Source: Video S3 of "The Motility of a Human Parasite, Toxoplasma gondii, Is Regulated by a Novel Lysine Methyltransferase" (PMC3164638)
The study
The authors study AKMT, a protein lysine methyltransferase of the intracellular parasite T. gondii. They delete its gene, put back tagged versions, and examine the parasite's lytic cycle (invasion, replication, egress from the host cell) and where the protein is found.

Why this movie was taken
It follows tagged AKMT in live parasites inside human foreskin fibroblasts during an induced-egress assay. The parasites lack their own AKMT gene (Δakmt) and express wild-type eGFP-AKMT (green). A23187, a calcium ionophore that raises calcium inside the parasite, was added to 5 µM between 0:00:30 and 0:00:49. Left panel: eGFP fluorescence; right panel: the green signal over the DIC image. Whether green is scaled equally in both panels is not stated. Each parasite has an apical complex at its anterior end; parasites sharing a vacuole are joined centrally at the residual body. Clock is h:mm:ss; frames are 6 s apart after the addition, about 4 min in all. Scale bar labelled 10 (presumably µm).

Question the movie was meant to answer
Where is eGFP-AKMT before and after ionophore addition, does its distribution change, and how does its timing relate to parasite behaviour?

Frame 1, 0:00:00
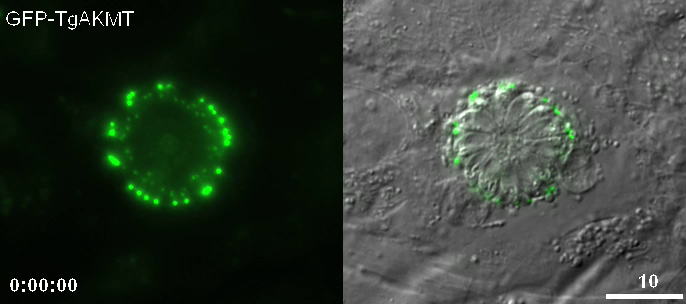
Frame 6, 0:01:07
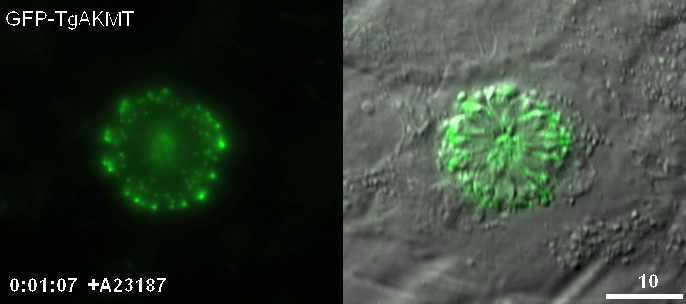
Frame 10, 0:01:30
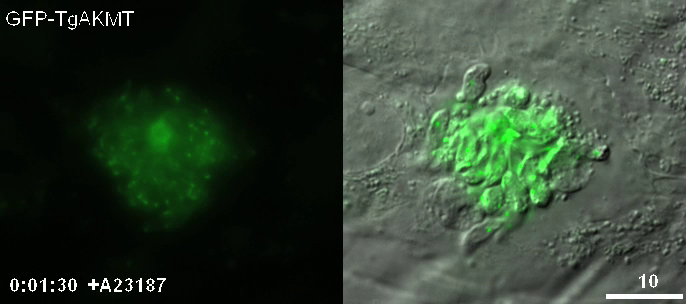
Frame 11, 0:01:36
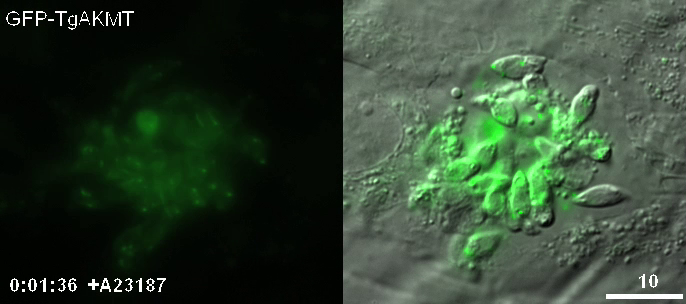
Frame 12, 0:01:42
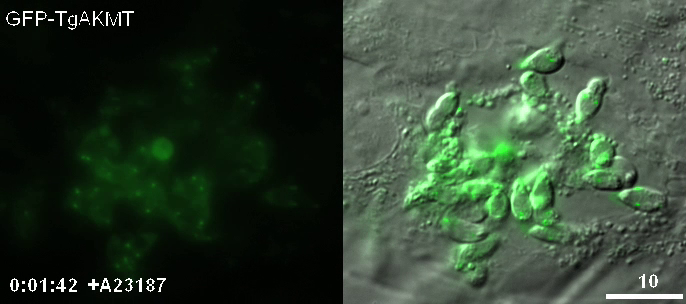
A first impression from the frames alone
Inner, possibly daughter, apical complexes keep AKMT while mature tips release it. The frames show outer tip spots dimming strongly from 0:00:49 to 0:01:24 while dots just behind them stay sharp and nearly as bright. A tip spot with a pair behind it is the layout expected of a mother with two budding daughters. If so, two complexes within micrometres in one cytoplasm respond oppositely to the same ionophore (inference). The hold on AKMT in an immature complex would then be insensitive to calcium, or would lack the releasing machinery, so that daughters keep their enzyme through an ill-timed egress. Neighbouring parasites at another depth could also supply some of the dots.

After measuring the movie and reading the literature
Budding daughters keep motility enzyme that mothers release
In one vacuole of dividing Toxoplasma parasites treated with a calcium-raising drug, 19 of 24 mature tip spots lost over half of their motility enzyme AKMT within about 40 seconds, while 21 of 32 half-built daughter tips kept at least 70% of theirs.

What cannot be tested comes first: this is one vacuole, with no bud marker, no calcium reading near daughters and no bleaching of daughter dots, and the paper's two other movies carry no fluorescence.

Toxoplasma builds two daughters inside a mother, so a dividing parasite holds three apical complexes. Here bright AKMT spots mark mother tips on the rim, with fainter, often paired dots about 2 µm inside. The authors name the inner dots daughter complexes, and fixed cells with tubulin and MORN1 markers support that. After egress I found three clear tip-plus-pair groups; other parasites showed only one or two spots.

The contrast is real but not absolute. Between 0:00:00 and 0:01:18, 19 of 24 rim spots lost more than half their amplitude, although 22 of 24 began saturated. Among inner dots 21 of 32 kept at least 70%, and 11 of 32 lost more than half, through real loss, defocus or mis-tracking. Nearby inner dots kept more than their rim spot in 20 of 24 comparisons. A planted dot made to fall to 0.40 was read back as 0.44, so such a loss is visible; but empty positions also showed that the tracker can jump to neighbours. A count without tracking settles it: to 0:01:24 summed inner signal fell to 0.75 and rim signal to 0.27, while the median inner dot went from 28.7 to 26.2 and the median rim spot from 135.6 to 37.8. A dip at frames 3-4 is focus or motion.

Mechanism is inference. Rim tips do not empty; they approach the daughter level, and in the triplets tip and daughters have similar brightness. The simplest reading is a large releasable pool on mature complexes above a smaller held pool. The first reader's idea, that daughters lack the release machinery, is also open: release needs PCKMT, FRM1 and actin, though FRM1 is already on buds. Rebinding from the cytoplasm is not excluded. Retention beyond early egress is not shown: in the one triplet followed, the daughters dimmed by frame 18 while the tip held.

The source plots seven mother complexes and, in the text read, does not discuss daughters after ionophore. The later papers opened did not report it in the passages read; two AKMT papers could not be opened. What is left as new is the measured mother-daughter difference. It needs unsaturated z-stacks with a bud marker, separate bleaching, and ionophore at successive bud stages.

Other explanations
1. Daughters lack the release machinery or do not respond to calcium (first reader). For: AKMT release needs PCKMT, FRM1 and actin, and a post-budding maturation step is proposed for FRM1. Against: FRM1 is already on buds. Not separable here from a missing labile pool; about 30%.
2. Daughters lose and rebind AKMT from the flooded cytoplasm: about 10%; needs bleaching of daughters.
3. Tracker jumps or neighbours' signal fake the retention. For: 7 of 32 shared endpoints, raised end floor. Against: the tracking-free counts and medians agree. About 5%.
4. Dots are other parasites' tips at another depth. For: thick rosette, summed planes. Against: author labelling and three triplets. About 4% as main cause.
5. Saturation, unknown display gamma, focus. Saturation hides mother loss, so it opposes the effect; focus explains only the frame 3-4 dip. About 5%.
6. Spindle pole label: Fig. S1C separates it from AKMT. About 2%.
Rivals overlap, so these do not add to 100%.

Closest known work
Nearest: PMC3164638, the source (opened): same movie, daughters identified, mother release plotted. Left as new: the daughters' much smaller loss, measured.
PMC13518913 (opened): ionophore-driven AKMT release needs PCKMT, FRM1 and actin; FRM1 on daughter buds; conoid/body ratios, no daughter AKMT release found in the passages read.
PMC6372287 (opened, keyword passages): AKMT needed for F-actin flux; no daughter AKMT dynamics in those passages.
PMC13387612 (opened, keyword passages): one inset with a retracted daughter conoid and a protruded mother conoid; a structural parallel, not AKMT.
PMC12663574 (search listing only, not opened): FRM1 anchoring in mature conoids, initial daughter assembly unaffected.
PMC3740173 and PMC7141177 (AKMT papers): could not be opened; they may mention it.

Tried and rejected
- Fully tracked dots only favours survivors; replaced by forced photometry on all starting dots, which exposed 11 of 32 losers.
- Forced photometry alone: its noise control showed jumping to neighbours, so a tracking-free count was added.
- 'Daughters keep all of it': rejected by the 11 of 32 and by the inner sum falling to 0.75.
- 'Daughters keep it for minutes': not established; one followed pair dims by frame 18.
- 'Every dispersed parasite carries a triplet': only three clear ones, others show one or two spots.
- Release beginning at frame 3: that dip partly recovers.
- Repeat in Videos S1 and S2: no fluorescence.

